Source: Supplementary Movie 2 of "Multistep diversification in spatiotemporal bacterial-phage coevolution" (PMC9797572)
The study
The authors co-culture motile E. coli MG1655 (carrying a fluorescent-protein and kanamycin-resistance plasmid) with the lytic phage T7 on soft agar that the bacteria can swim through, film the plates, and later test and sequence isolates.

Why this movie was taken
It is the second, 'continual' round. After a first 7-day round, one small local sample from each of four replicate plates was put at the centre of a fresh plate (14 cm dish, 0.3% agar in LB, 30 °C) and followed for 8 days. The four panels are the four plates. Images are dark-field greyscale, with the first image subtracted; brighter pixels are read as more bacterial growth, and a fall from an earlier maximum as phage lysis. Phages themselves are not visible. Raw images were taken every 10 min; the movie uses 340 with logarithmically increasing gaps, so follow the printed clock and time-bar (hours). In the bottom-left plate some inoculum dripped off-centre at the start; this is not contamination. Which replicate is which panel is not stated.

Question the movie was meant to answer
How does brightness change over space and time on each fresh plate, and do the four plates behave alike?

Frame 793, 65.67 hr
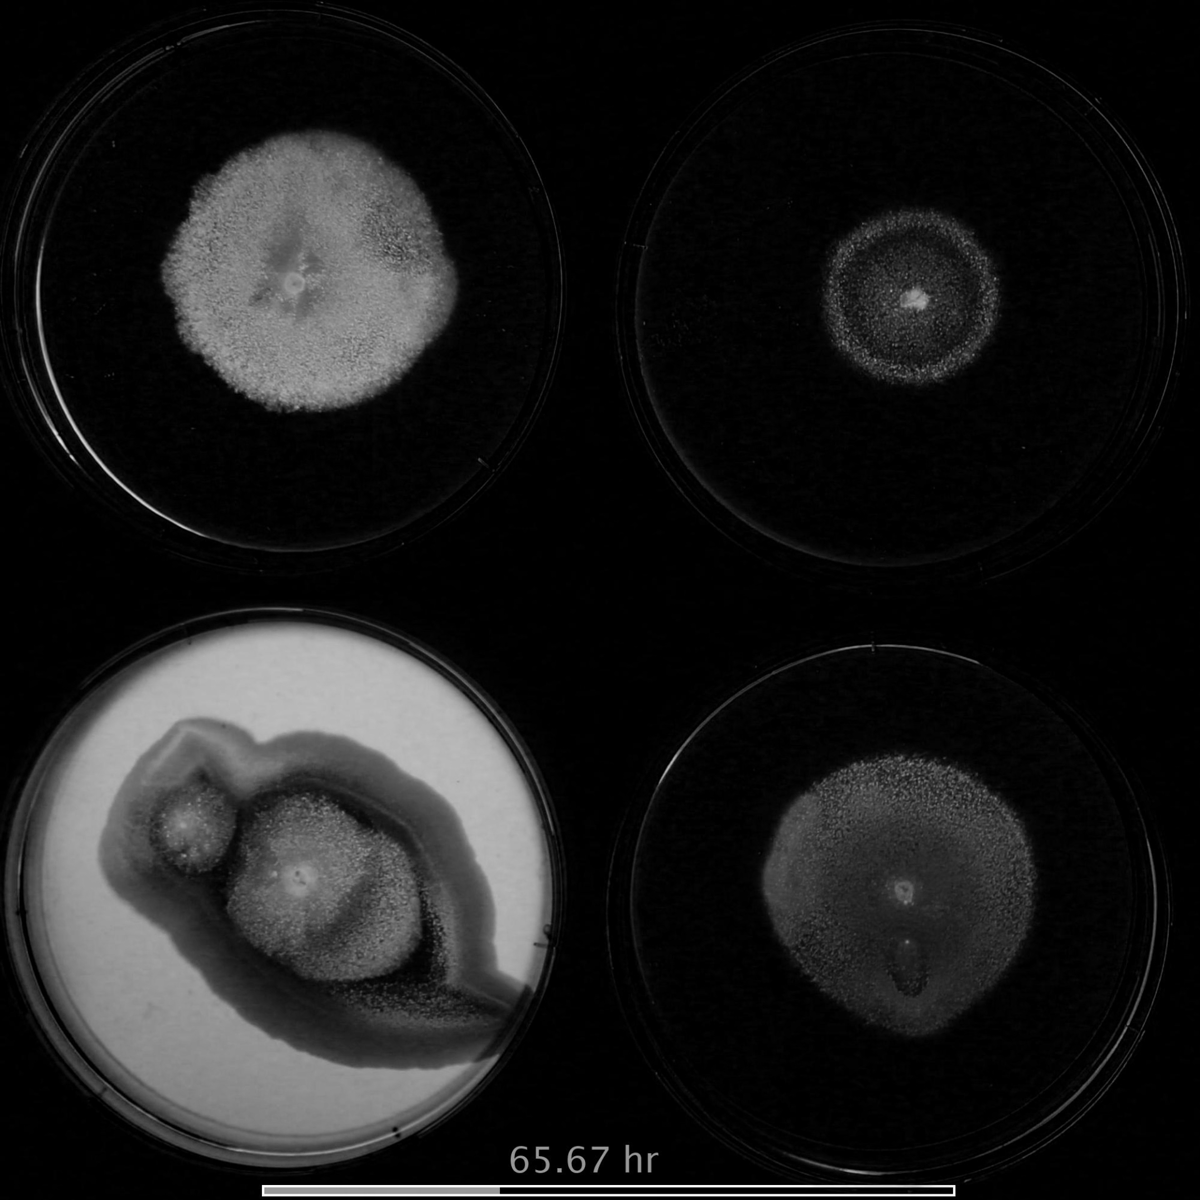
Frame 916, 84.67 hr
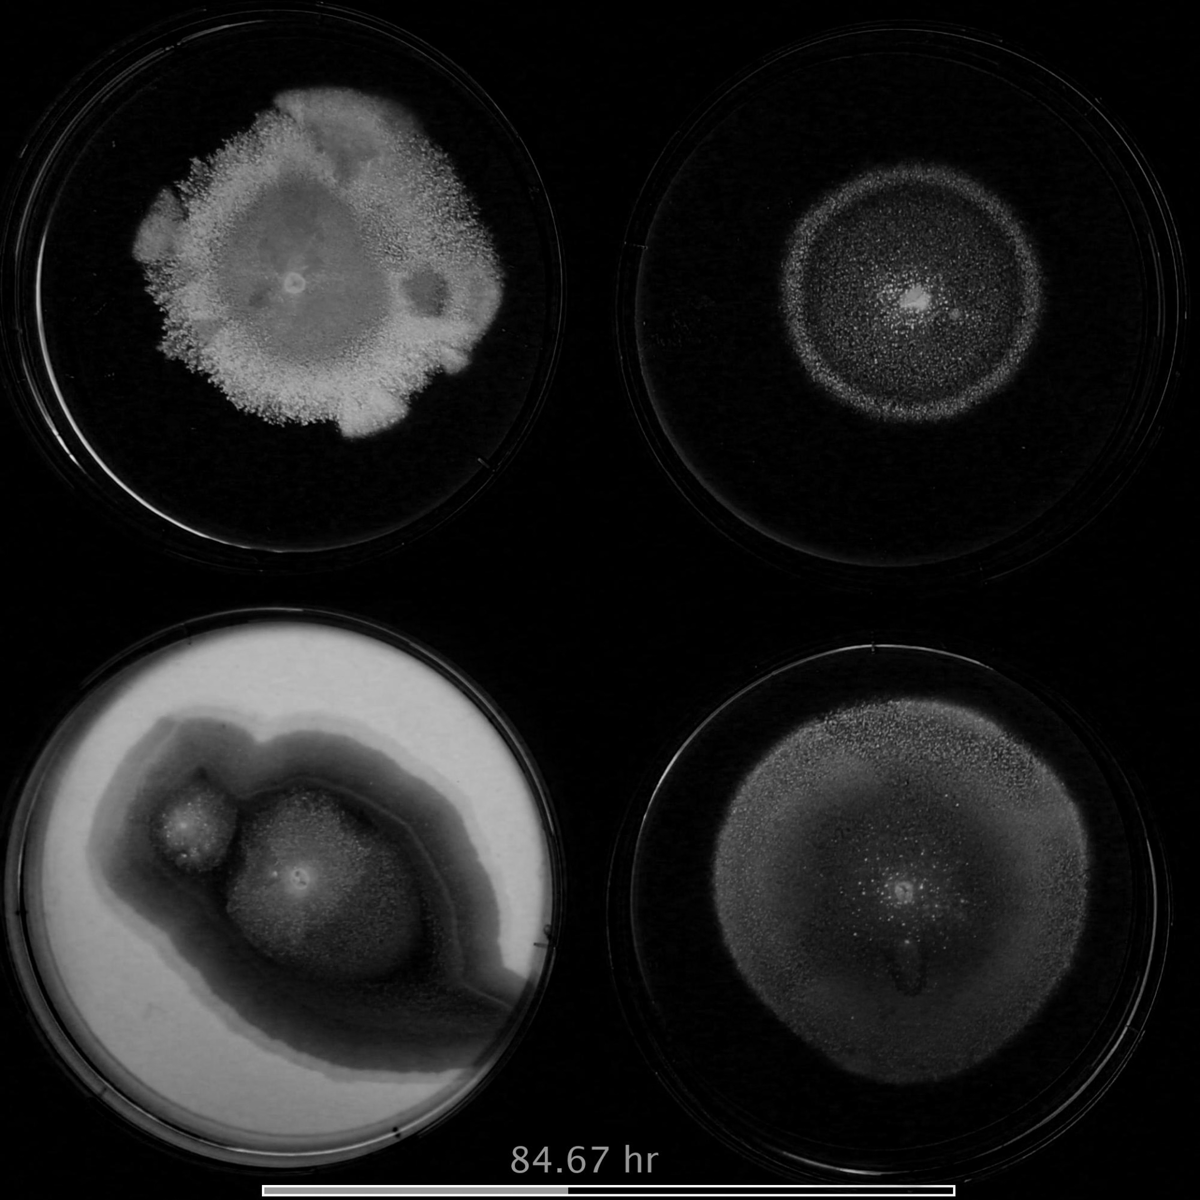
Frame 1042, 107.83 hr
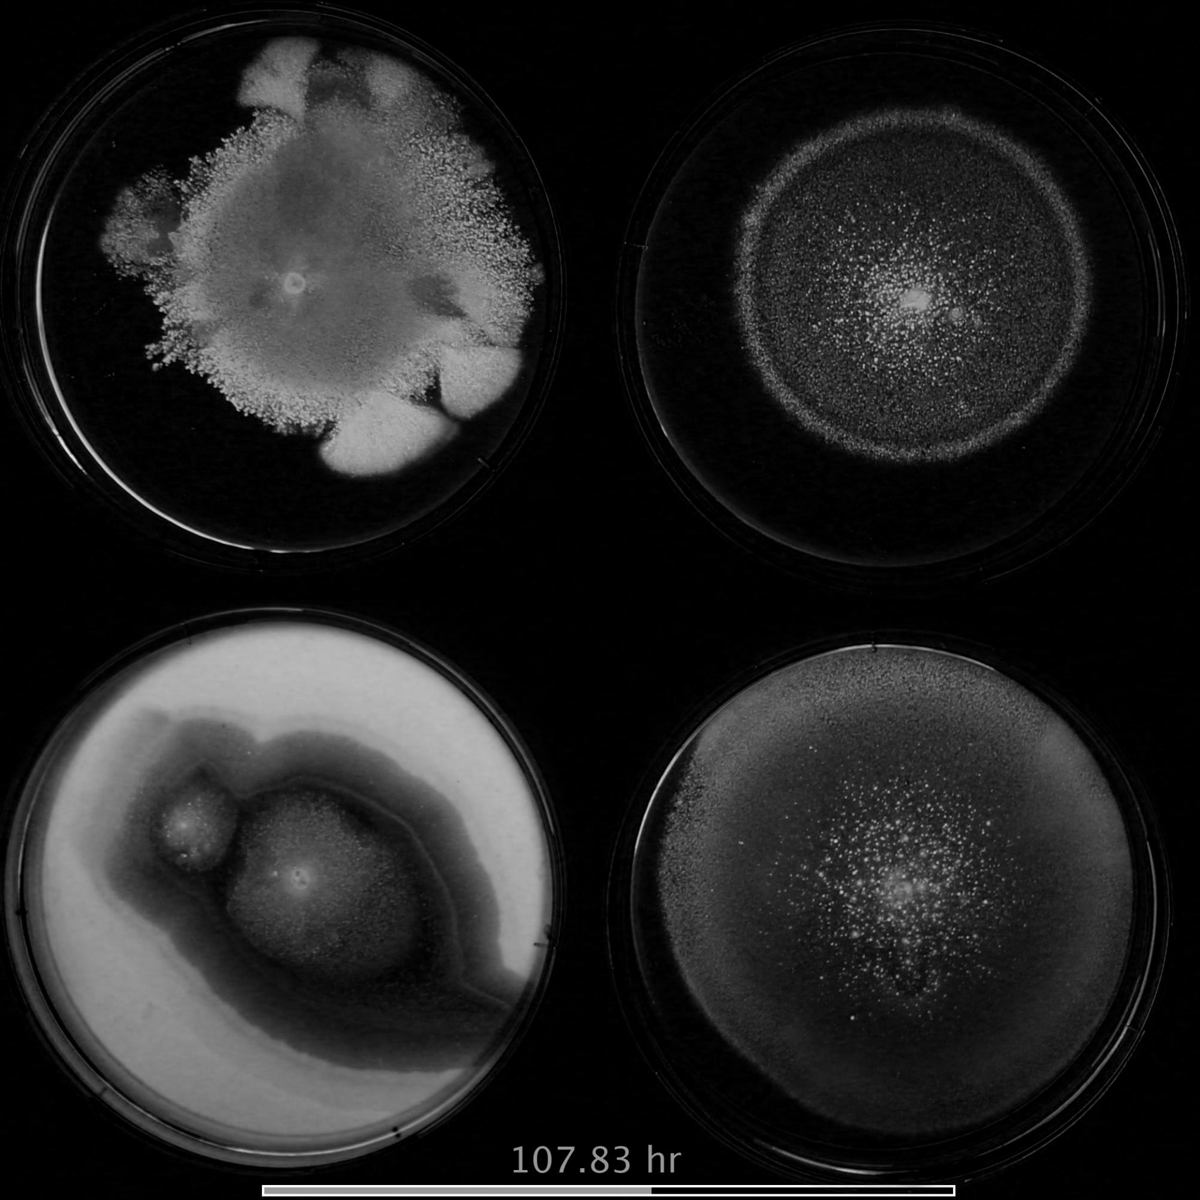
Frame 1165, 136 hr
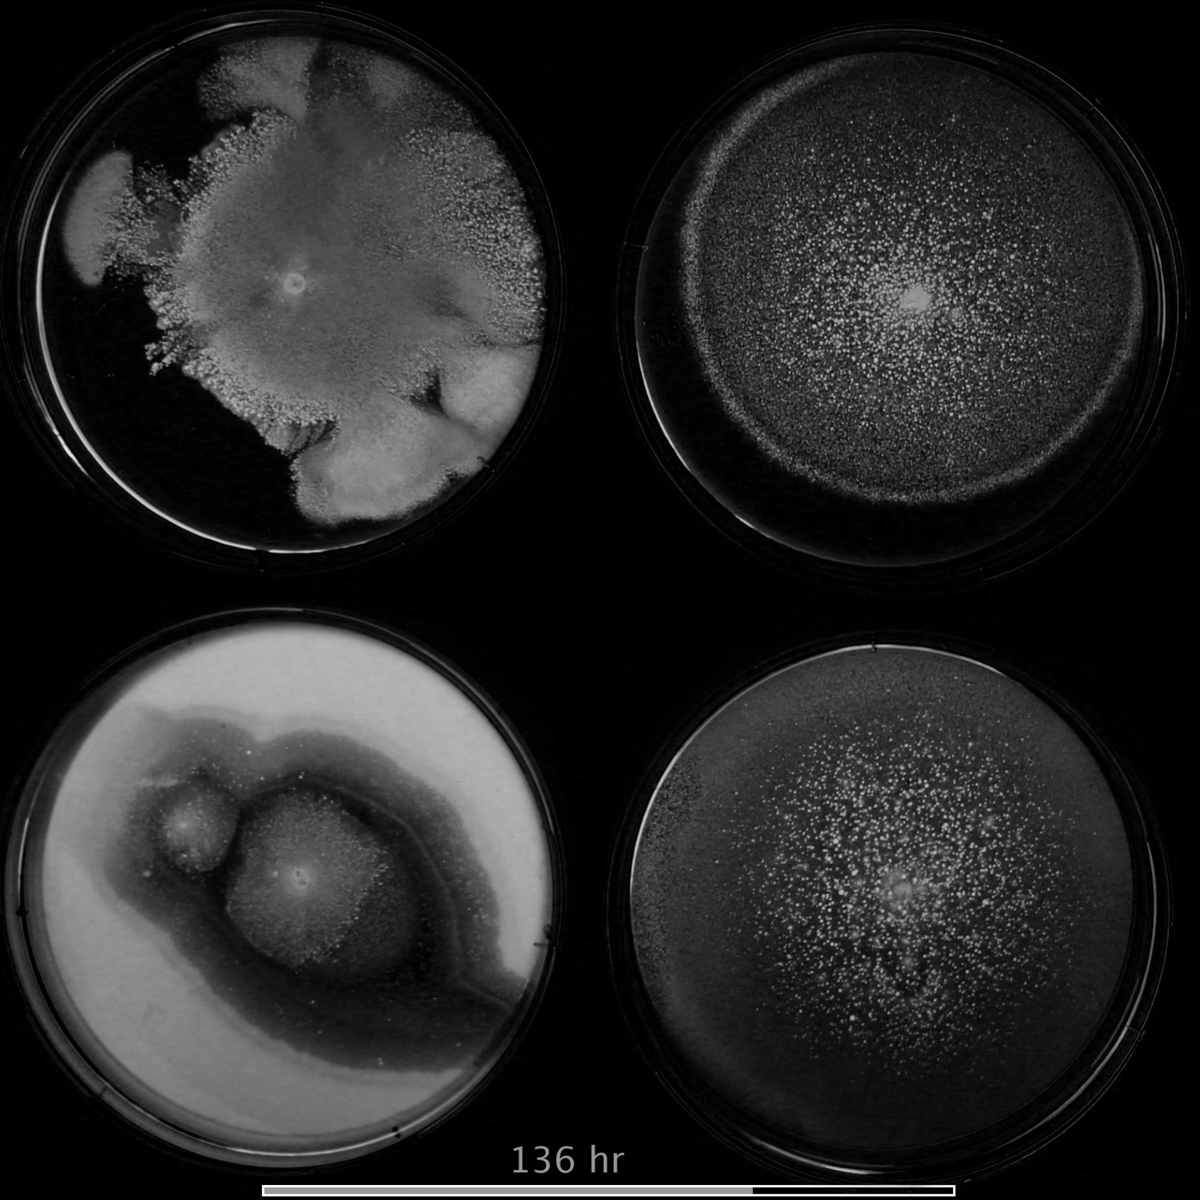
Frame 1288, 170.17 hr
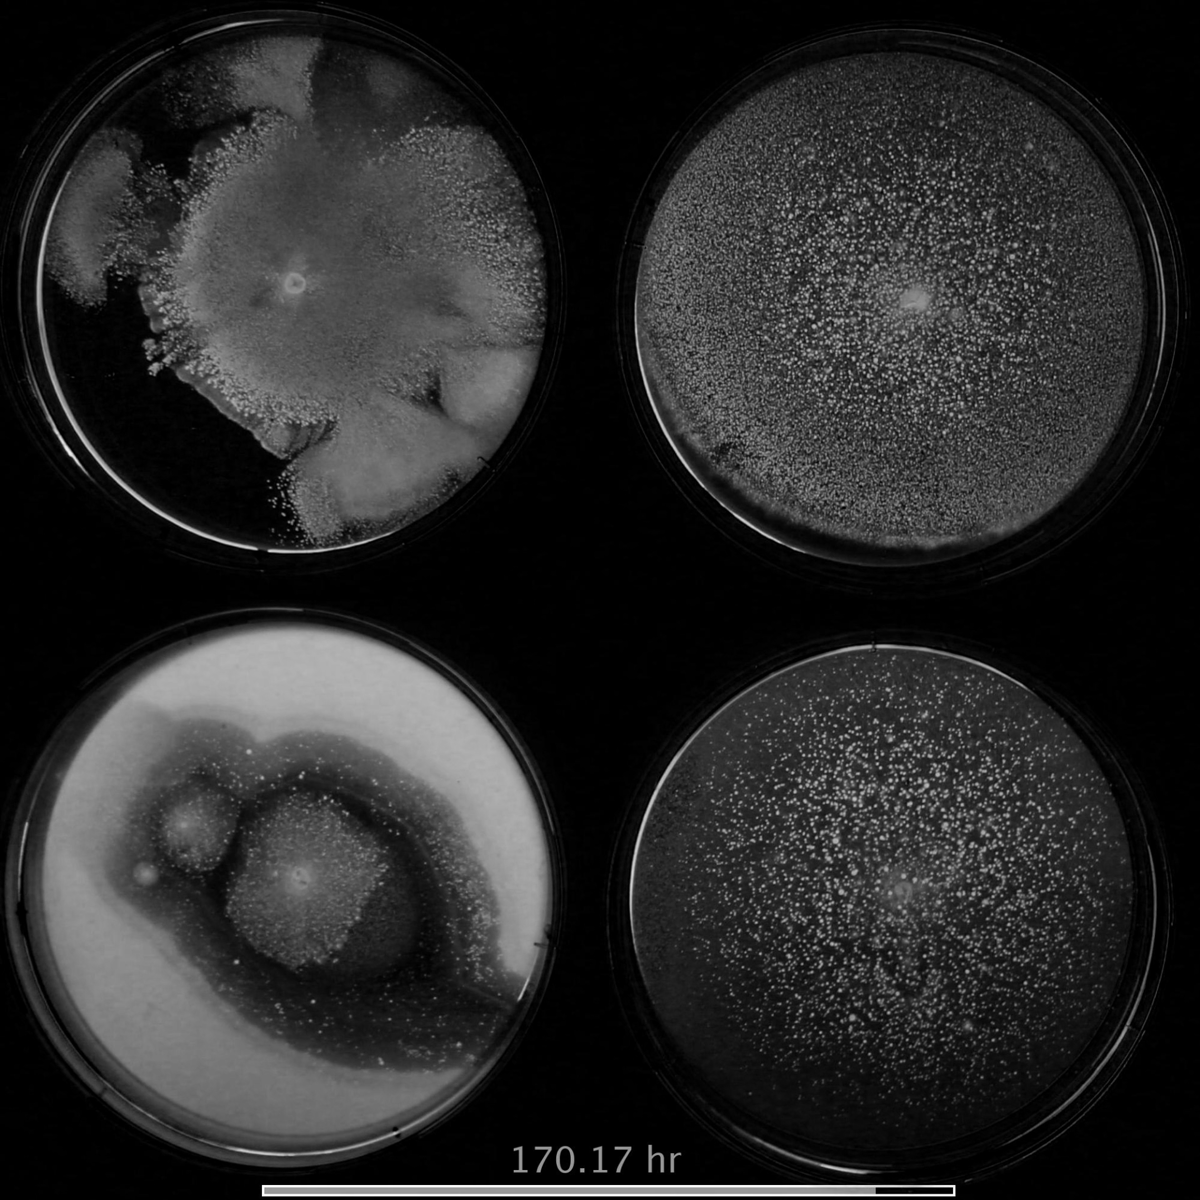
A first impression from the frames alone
A second, shallow dimming front leaves the halted halo and crosses a days-old lawn at constant speed. Frames: the sharp halo edge stops by about 72 h. A separate low-contrast step then detaches from it, keeps the halo's scalloped outline, and travels at about 0.35 mm/h (notes) to the wall by about 130 h. Known: other work reports T7 crossing E. coli lawns and infecting starved cells. Inference: a travelling infection that kills only a fraction of dormant hosts, an evolved phage, or a chemical or starvation front released by the lysed zone. A steady speed over more than two days argues against simple diffusion, which should slow down. Two successive fronts of different depth from one boundary are not explained by the background.

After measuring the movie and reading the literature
Faint dimming wave crosses a days-old bacterial lawn
On one plate of bacteria and phage, after the deep phage-cleared halo stopped widening, a faint dimming wave kept moving outward at about a third of a millimetre per hour, for up to four days, through a bacterial lawn that had stopped getting denser.

Not tested, and not testable here: phage titre or live counts on either side of the front, a sample ahead of it, and a phage-free lawn kept for 8 days. The event is 1 lawn on 1 of 4 plates. What follows is firm about the movement and inferential about its cause.

On the lower-left plate a swimming lawn filled the dish by about 55 h while phage cleared a deep halo. A fainter step then moves outward in 6 of 6 sectors as a thin track and a closed ring with the halo's outline. In the south the fall at the front is at least 1.5 grey levels per hour, against at most 0.54 elsewhere.

In the two sectors with long paths, position is nearly linear in time at about 0.34 mm/h to 160-168 h, better than square-root-of-time, and the step does not broaden late. Speed is not strictly constant: it rises slightly with distance in both. Brightness stays down behind it, with no bright band. This disfavours passive diffusion and migrating bacteria.

The moving front never stops. It slows to 0.15-0.2 mm/h near 62-73 h and recovers, while its depth falls from about half the brightness to 13-20% and then mostly to a few per cent. The halo edge is where deep clearing ended. Among places where lawn arrived at the same time, the step weakens with lawn age in 5 of 5 strata, flattening after about 60 h. Age is not the whole story: later-formed lawn keeps a deeper step at equal age, and southern depth rises again farther out by one measure.

I favour a T7-lineage infection wave that lyses only part of an ageing lawn, about 60%. The paper's sampling map shows three phage isolates at the one sampled site in this lawn, which the front crossed near 141 h. Against it, wild-type T7 replicated on MG1655 8 h after subculture but not at 12 or 48 h. A variant phage, a susceptible minority or a non-phage relay therefore stay open.

The paper does not describe the front in the passages, figures and supplements I opened; its dominance map marks this lawn as bacterial. T7 fronts at 0.2 mm/h on young lawns, extended T7 plaque growth and frozen lysis patterns in swim plates are known. What is left as new is one shallow wave outrunning a frozen edge.

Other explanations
1. Distinct phage variant, or killing of only a susceptible minority in a mixed lawn. For: coevolved inoculum; speed dips and recovers as depth changes; the step remains 3-8% after 60 h, as a fixed minority would give. Against: tracks join, and early depth varies smoothly. About 20%, and compatible with the best explanation.
2. Self-propagating non-phage change (stress or death signal, lysin relay, cell shape). For: shallow, no recovery, T7 hibernation in deep-dormant hosts. Against: needs an amplifying relay. About 13%.
3. Passive diffusion of a chemical, oxygen or pH front. Against: linear or slightly accelerating position and no broadening. About 3%.
4. Motile bacteria crossing the lawn. Against: no bright band before or after. About 3%.
5. Artefact. Against: moving closed contour, while global flicker appears at all positions at once. Under 1%.

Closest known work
Nearest: PMC4690605 (opened, passages): T7 crosses an E. coli lawn at about 0.2 mm/h, slowing slightly; tracking was limited to 22 h, fronts being hard to detect later, probably from stationary phase. Same: near-constant T7 wave. Differs: young lawn, no shallow second regime.
PMC7108739 (opened, passages): phage with motile hosts in 0.3% agar; lysis pattern immobilised by nutrient depletion, persisting at least 48 h. Same: frozen lysis zone. Differs: no front beyond it reported in the passages read.
PMC10761892 (opened, passages): T7 replicates on early stationary MG1655 but not at 12 or 48 h; cites older reports of T7 on starved hosts. Same host and phage. Differs: liquid culture, wild-type T7, no spatial wave.
PMC12692476 (opened, passages): says T7 plaques can keep enlarging over greatly extended periods, citing older work I did not open. Differs: no two-depth front described in the passages read.
PMC5014867 (abstract only): T4 kills stationary E. coli.
Left as new: one example of a shallow, near-constant-speed front outrunning a frozen halo edge in a lawn up to about 100 h old, weakening with lawn age.

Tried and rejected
Diffusion, flicker and bacterial migration were tested and disfavoured. Two independent fronts from one boundary: tracks join, though two phages are not excluded. Strictly constant speed from the halo edge: rejected. A depth pattern set by age alone: rejected. N erf fits failed after 110 h; the N-NE aligned stack had no pixels; outer N, NE, W and NW timings are not relied on. No similar front found on the other three plates or in Movie 1, which lack a suitable lawn.

